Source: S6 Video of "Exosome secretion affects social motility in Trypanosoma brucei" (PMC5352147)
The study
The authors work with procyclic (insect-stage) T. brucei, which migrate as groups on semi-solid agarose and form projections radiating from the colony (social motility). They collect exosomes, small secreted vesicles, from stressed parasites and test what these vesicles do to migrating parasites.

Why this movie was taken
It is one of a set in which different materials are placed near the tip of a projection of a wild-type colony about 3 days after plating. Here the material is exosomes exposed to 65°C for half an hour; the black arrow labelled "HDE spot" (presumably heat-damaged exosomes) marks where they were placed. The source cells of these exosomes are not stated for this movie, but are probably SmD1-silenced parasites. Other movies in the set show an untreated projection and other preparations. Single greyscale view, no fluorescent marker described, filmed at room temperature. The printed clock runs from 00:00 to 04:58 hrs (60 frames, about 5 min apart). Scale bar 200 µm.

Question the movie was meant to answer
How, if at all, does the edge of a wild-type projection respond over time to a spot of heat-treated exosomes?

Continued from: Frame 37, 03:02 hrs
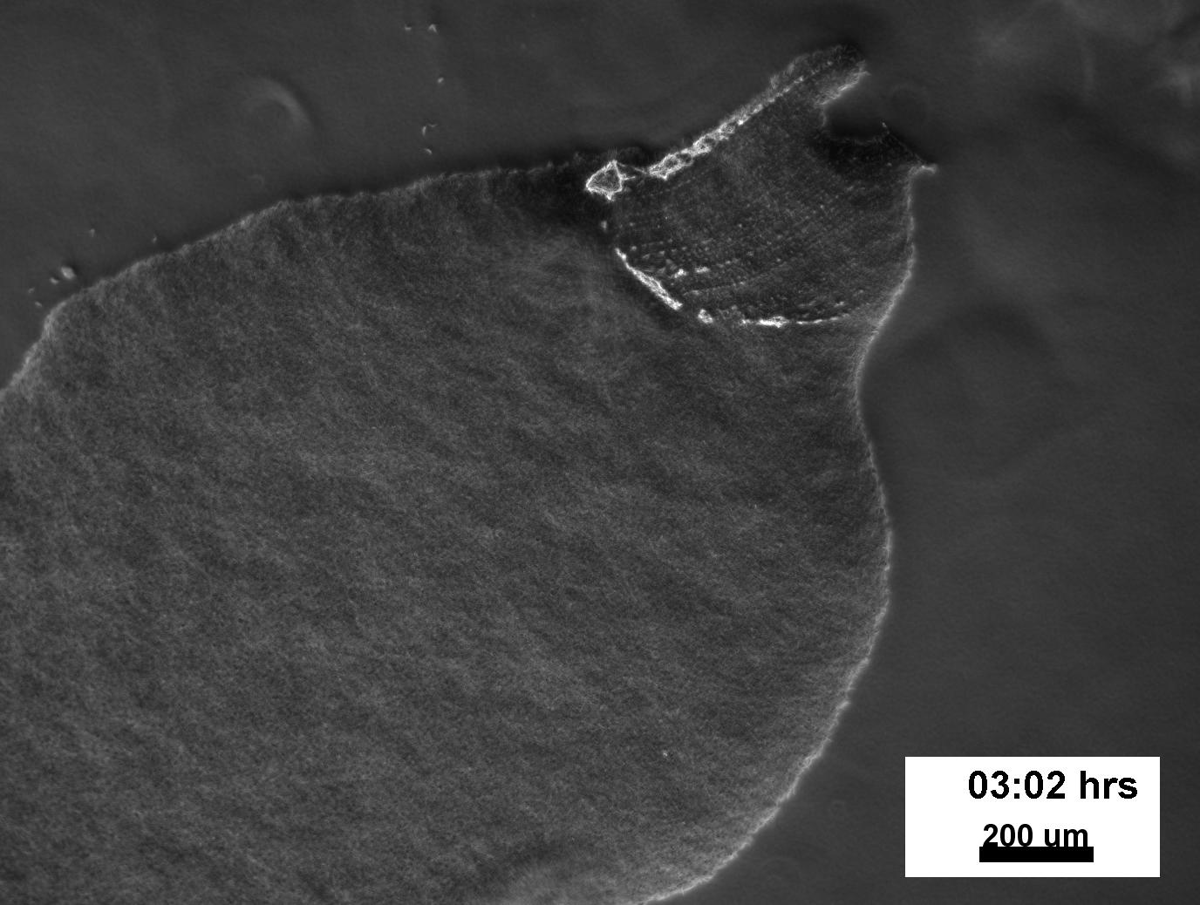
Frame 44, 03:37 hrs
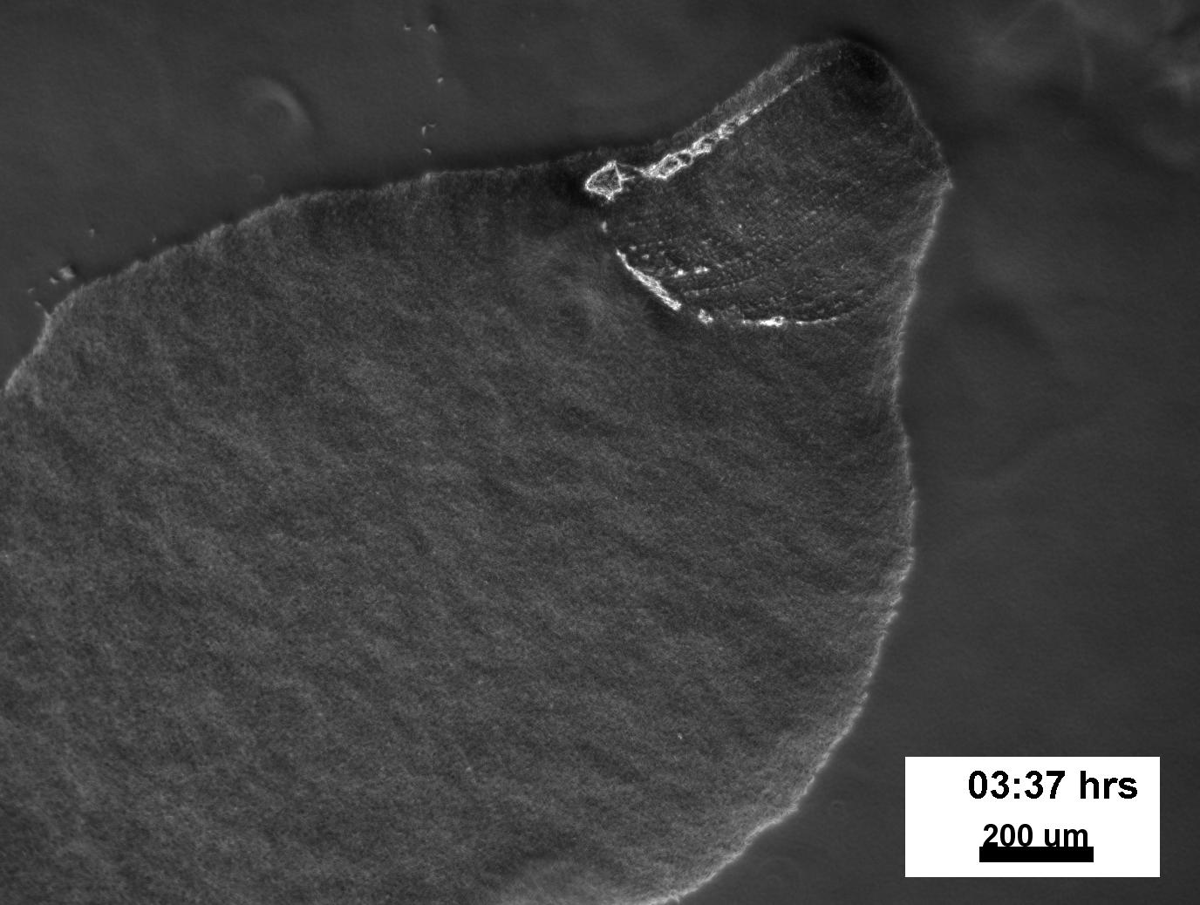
The parasites close the last bay and turn lobe and strand into one broad, rounded projection tip over the disturbed agarose. Roughly 100 µm of open bay fills within about ten minutes, leaving a nearly straight front. That front then bulges outward by about 40–55 µm in the remaining 25 minutes, roughly 2 µm/min and somewhat faster than the right shoulder, while the corner below it hardly moves. The concave fluid edge probably relaxed quickly by surface tension, carrying cells with it; the slower bulging fits flagellar-driven spreading, perhaps still helped by a rounding fluid edge.

The darkened corner regains fine grain, which fits a thinned layer being restocked with cells and fluid, though the new outer tip now looks dark as well. Along the groove, the community forms a fringe about 30–40 µm beyond its outer side, so the groove no longer confines them.

Below, the notch floor advances about 60 µm against 40–50 µm at the shoulder, leaving only a shallow dip. Sustained expansion from all these edges argues further against lasting inhibition or repulsion by the heated exosomes, without showing attraction.

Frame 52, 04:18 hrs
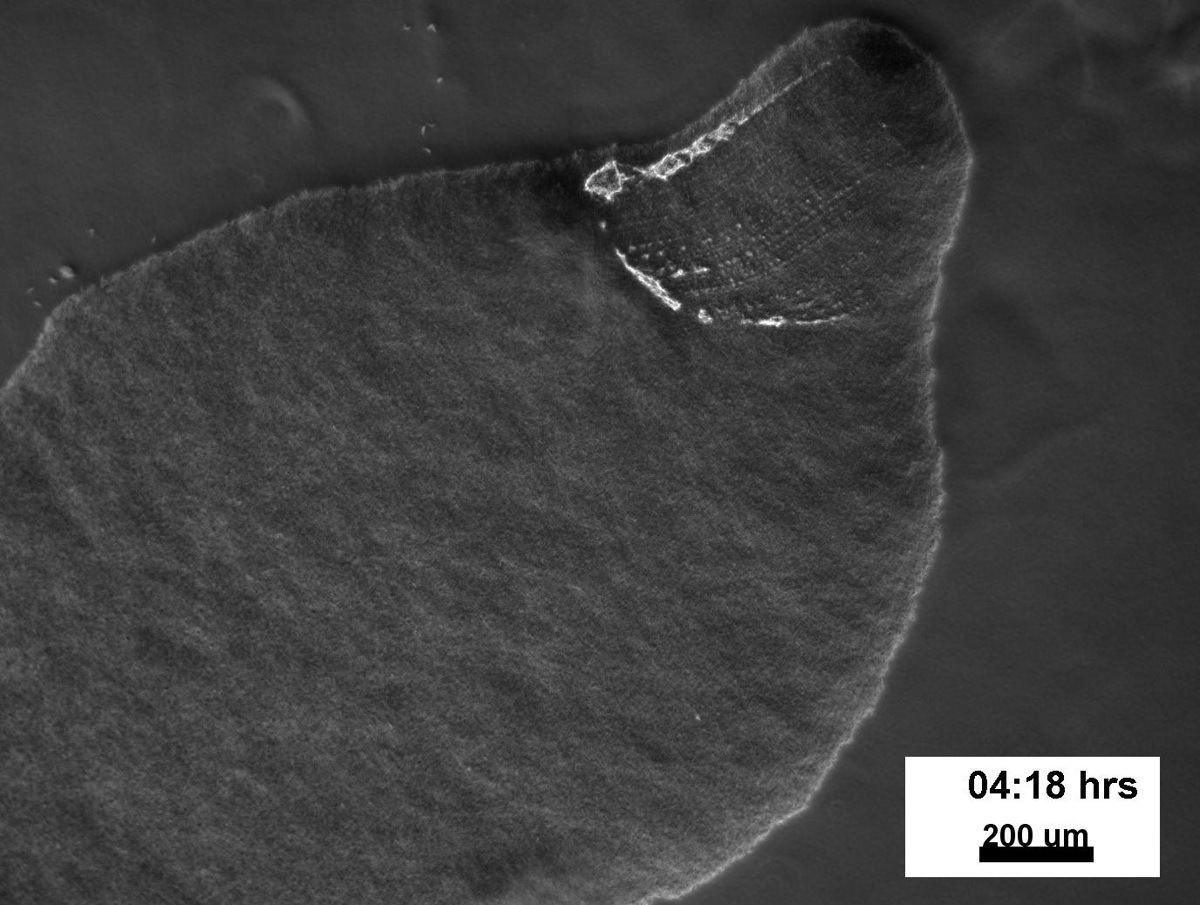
The community now advances as one nearly continuous front, with the lobe on the disturbed agarose and the older shoulder moving at similar speeds. The lobe's outer face and the right shoulder each gain about 50 µm in 41 minutes, roughly 1.2 µm/min, as expected for ordinary group swimming in a shared film. The notch floor gains about 60–70 µm, moving fastest around 04:02–04:12, when its kink flattens into an almost straight edge. The lobe's sharp corner rounds off too, probably because surface tension evens out the fluid margin as cells fill in behind it.

The dark area travels outward with the lobe's tip. A moving thin or sloped leading layer explains this better than the one-time drainage proposed earlier.

Expansion remains polarised: the far upper margin and lower flank barely move. This could simply be the projection's existing direction of growth, so it is not evidence of attraction. Continued growth across the heated-exosome site again argues against lasting repulsion.

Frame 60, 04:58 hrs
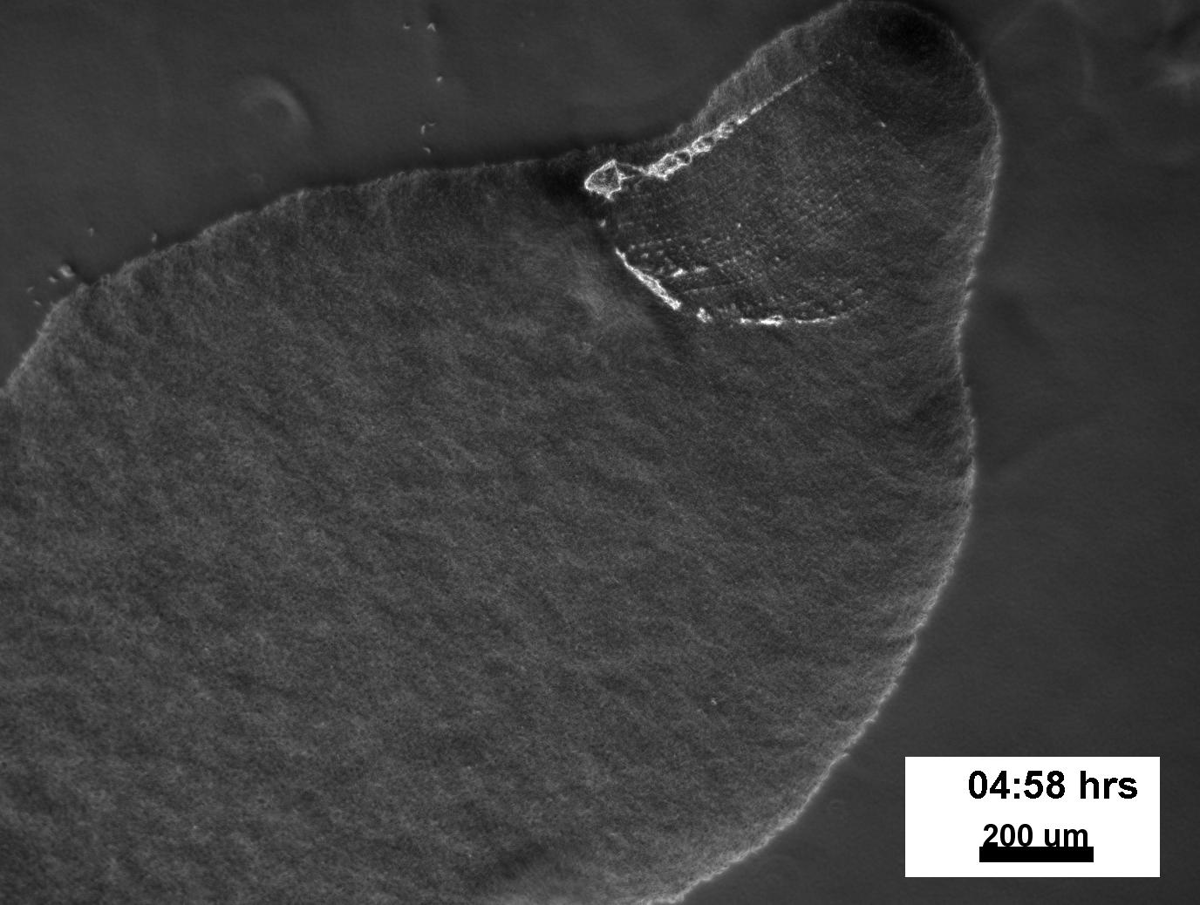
The community keeps advancing as a coherent group to the end of the movie, carrying its edge well beyond the heated-exosome site. The lobe's outer face and the right shoulder each gain about 45–50 µm in 40 minutes, close to the previous 1.2 µm/min, which fits sustained group swimming within a shared fluid film.

The edge between them gains roughly 60 µm, yet a shallow dip remains and its small step shifts toward the shoulder. The earlier near-straightening was therefore not complete; local catching and release of the fluid edge probably explains the uneven progress. The dark leading region again travels with the lobe tip, supporting a thin or sloped front over drainage.

The far upper margin and most of the lower flank still barely move. Across the five hours, the parasites entered the spot's surroundings and kept that ground, so this movie shows no lasting repulsion. Attraction remains unproven because grooves guided the entry, and only comparison with intact exosomes can show whether heating removed an activity.

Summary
Procyclic trypanosomes swim by flagellar beating but spread as a group within a shared surface film. In the first 20 minutes the community closed its ragged shoulder, overtaking stranded bodies, and then advanced coherently. By 01:20 it had breached its margin beside the heat-treated spot, and streaks, probably parasites, ran along the disturbed agarose within minutes. These became a grainy lobe that passed over the marked place by about 01:30 and grew steadily to 02:06, while individual bodies entered a nearby pit and groove ahead of the group. Lobe and groove strand then closed together from their inner end and, around 03:00, fused abruptly over a further 100 µm, probably because their fluid films coalesced; by 03:37 they formed one rounded tip. From then to 04:58 the lobe and right shoulder advanced together at about 1.2 µm/min. The notch between them shrank to a shallow dip, while the far upper margin and most of the lower flank moved little. The system thus showed two modes: steady group expansion and short, fast bursts guided by the surface.

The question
The projection edge advanced into the site of the heat-treated exosomes, covered it and kept it. The movie answers this clearly for lasting repulsion at the edge: 01:20 shows entry, about 01:30 coverage of the marked place, and 03:37 and 04:58 continued expansion without retreat. Companion movies give this some context. An undisturbed projection tip advanced at about 1.4 µm/min, close to the 1.3 µm/min of the right shoulder here after the first hour. Near intact exosomes, a projection first advanced, then withdrew from about two hours onward, by roughly 80 µm at five hours and 170 µm by the end, whereas an edge given serum crept forward without withdrawing. The five hours filmed here were therefore long enough to show a comparable withdrawal, and none occurred. This fits heating having removed a repellent activity, but these are single movies, partly at another magnification, with surface damage that differs between plates. The notch beside the lobe could still reflect weak, temporary inhibition, though pinning of the fluid edge fits better because it eased. The directional entry is not evidence of attraction, since grooves guided it. Replicates and a heated buffer control applied in the same way are still needed.

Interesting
1. Fast bursts followed grooves and fluid contacts. Capillary flow probably carried cells, so wetting may steer communities independently of chemical signals. I am moderately sure. Other work describes these parasites as trapped in a thin fluid layer on the gel and stopped at its border (PMC7987620). Scratches without exosomes, tracer beads and flagellar-motility mutants would separate flow from swimming.

2. The farthest isolated bodies on open agarose beyond the upper margin stayed within about 3 µm of their starting place for five hours, yet a lone elongated body in the pit changed place and angle in every frame before the group arrived. The difference suggests that single parasites need a pocket of fluid to move, although the still ones could be dead. Viability dyes, high-magnification imaging and local addition of fluid would test it.

3. Bright deposits persisted in the pit, groove and first contact line after the community passed over them. In the pit and groove they built up from separate bodies of parasite length, so a cellular origin is likely there; for the contact line it remains uncertain, because surface relief could look the same. Fluorescent parasites with a viability stain, and z-stacks, would distinguish these, and labelled exosomes would show whether vesicles collect there.

